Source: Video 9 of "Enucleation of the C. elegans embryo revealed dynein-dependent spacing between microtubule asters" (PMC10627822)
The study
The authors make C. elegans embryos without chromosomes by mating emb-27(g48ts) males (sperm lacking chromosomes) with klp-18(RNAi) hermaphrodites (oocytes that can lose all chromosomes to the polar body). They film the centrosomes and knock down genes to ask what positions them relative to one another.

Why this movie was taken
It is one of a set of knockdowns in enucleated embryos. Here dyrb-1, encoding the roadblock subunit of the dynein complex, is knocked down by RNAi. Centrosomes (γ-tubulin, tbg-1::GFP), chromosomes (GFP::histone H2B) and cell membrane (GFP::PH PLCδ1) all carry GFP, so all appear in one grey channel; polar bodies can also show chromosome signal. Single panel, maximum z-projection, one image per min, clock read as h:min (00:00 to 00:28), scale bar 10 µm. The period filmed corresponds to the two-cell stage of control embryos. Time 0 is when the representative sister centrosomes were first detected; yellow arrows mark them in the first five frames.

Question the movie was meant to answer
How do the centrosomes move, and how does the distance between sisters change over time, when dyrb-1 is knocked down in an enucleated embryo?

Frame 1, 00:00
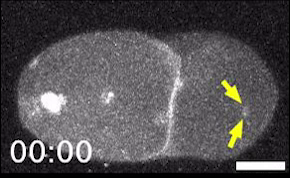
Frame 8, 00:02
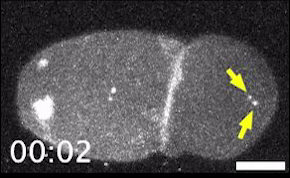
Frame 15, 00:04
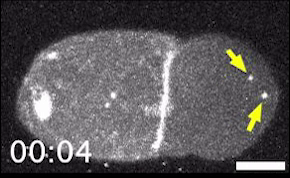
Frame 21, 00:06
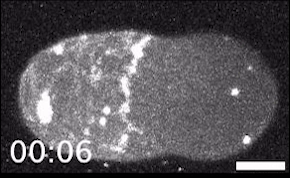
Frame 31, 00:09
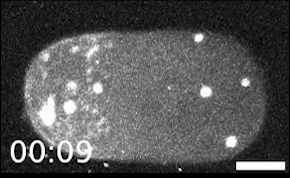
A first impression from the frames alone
The fastest sister separation happens while the partition retreats, and the inner sister moves with it. Seen: between about 00:05 and 00:07 the inner arrowed centrosome moves roughly 11 µm anteriorly. Over the same minutes the partition moves roughly 12 µm anteriorly and breaks up. Both then nearly stop. The anterior pair barely shifts along the long axis, so this is not simple translation of the whole embryo. Inference: much of the measured separation (about 6 to 12 µm) may be coupled to cytokinesis failure. The aster could push the membrane, a retreating membrane could draw cytoplasm and aster forward, or loss of the barrier could free the aster to centre. If so, the distance curve is not a clean readout of DYRB-1-independent sister separation. The coincidence is seen; the causal direction is unknown.

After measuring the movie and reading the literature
Sister centrosomes part as a failed furrow retreats
In this one worm embryo without chromosomes, two sister centrosomes part fastest while a failed dividing wall slides away and breaks up, but most of that parting runs across the direction of the slide, and other embryos differ in timing and direction, so the wall's role is untested.

First, what could not be tested: no movie labels microtubules or flow, positions here are two-dimensional, and only three embryos have a partition I could score. The cause is open.

The coincidence itself is real in this embryo. A bright partition, left from a nearly successful first division, slides about 10 µm anteriorly between 5 and 7 minutes and breaks up, while the inner marked centrosome travels about 11 µm the same way and stops. The fastest separation falls in the same minute as partition retreat in 2 of 3 embryos, Videos 9 and 4; in Video 2 it follows fading by about two minutes.

The inference that retreat makes much of the distance is weaker. In Video 9 the outer sister is also carried 5.4 µm anteriorly. The sisters lie across the embryo, and in the fastest minute nearly all added distance is transverse, at right angles to the retreat; across both minutes axial stretch supplies about 2 of 5.7 µm. Video 4's largest step is likewise mainly transverse. Video 2's is axial, and speaks against generalising.

Two embryos separate the events further. In Video 8, with both pulling forces impaired, a deep furrow regresses while the sisters remain within 4 µm and shift together with the cell end. In Video 4 the sisters are already 9-11 µm apart before the partition moves much, though that partition shows a gap and may not be sealed.

Several measurements favour coupling. The inner sister keeps a nearly constant distance of about 22 µm from the partition in Video 9; Video 4's jump comes in the minute of collapse; and Video 8's later separation accompanies a new furrow. I therefore hold at only about 55% that spacing on its own schedule supplies most of the separation, with regression carrying the pair along and sometimes adding to it. Dynein as the force in this embryo is inferred from the paper's knockdowns.

The paper's averages fit: the dyrb-1 curve (11 pairs) is steepest at 5-7 minutes, and nucleated controls reach a similar distance by 7 minutes, although their sisters ride a nucleus. The paper reports failed cytokinesis and cytokinesis-linked flow in late movement, but does not align early separation with partition loss; its stills of this embryo jump from 5 to 12 minutes. The nearest other paper opened, on frog extract asters, shows mixed dynein and actomyosin forces without a failed membrane. Six searches found no such alignment.

The useful residue is modest: partition timing should be scored per embryo against three-dimensional distance, which the authors' stacks should allow.

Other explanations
1. Retreating membrane or bulk flow draws the inner aster and makes much of the distance: ~20%. For: equal 10-11 µm displacements and constant gap in Video 9; same-minute step in Video 4; later separation with a furrow in Video 8. Against: mainly transverse separation in 2 of 3; outer sister carried too; anterior pair moves only ~1.3 µm as the partition reaches it; Video 8 regression without separation; Video 2 lag.
2. Loss of a barrier frees the inner aster, as the main cause: ~15%. For: Video 2's axial run after fading, axial +4.3 µm in Video 9 at 6-7 min. Against: 9-11 µm reached before collapse in Video 4; Video 4's jump mainly transverse; its partition has a visible gap.
3. Aster pushes the partition: ~3%. The ~22 µm gap and the partition moving at 4-5 min while the inner sister still moves posteriorly speak against it; microtubule contact untested.
4. Wrong sister identity or projection distorts the numbers: ~7%. Whole-field drift is excluded because anterior and posterior pairs do not shift together.

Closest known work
PMC10627822 (source, opened): same embryo and distance curve; already proposes cytokinesis-coupled flow as a mover of centrosomes, tested with nmy-2 in nucleated dhc-1 embryos. What is left as new: per-minute alignment of early sister separation with the regression of the failed partition, in 3 embryos.

PMC7759381 (opened in passages): nearest other paper opened. Frog egg extract asters separate through dynein plus actomyosin, with cytoplasm co-moving. Same: separation mixes two force sources. Differs: extract, no failed membrane.

Abstracts only, not opened: PMC5838244 (aster migration forces in C. elegans), PMC9799973 and PMC7401816 (asters act on furrowing), PMC10911390 (asters in Drosophila explants). None mentions partition regression against sister distance.

Six searches, matching titles and abstracts only, found no such alignment.

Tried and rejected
Whole-field drift: rejected (pairs move differently). Duplicate frames: 29 real images. Notch detector: gives ~2.4 µm for Video 9's visible furrow and ~4.5 µm for Video 8, but is too weak to score Videos 4 and 6. Automatic partition position is unreliable after break-up and was not used there. My earlier draft called Video 4's 8-9 min step axial; the coordinates show it is mainly transverse, so that was withdrawn. Cytoplasmic flow was not measured. Video 3 (nucleated control) was not opened; Fig 2B images stand in for it.

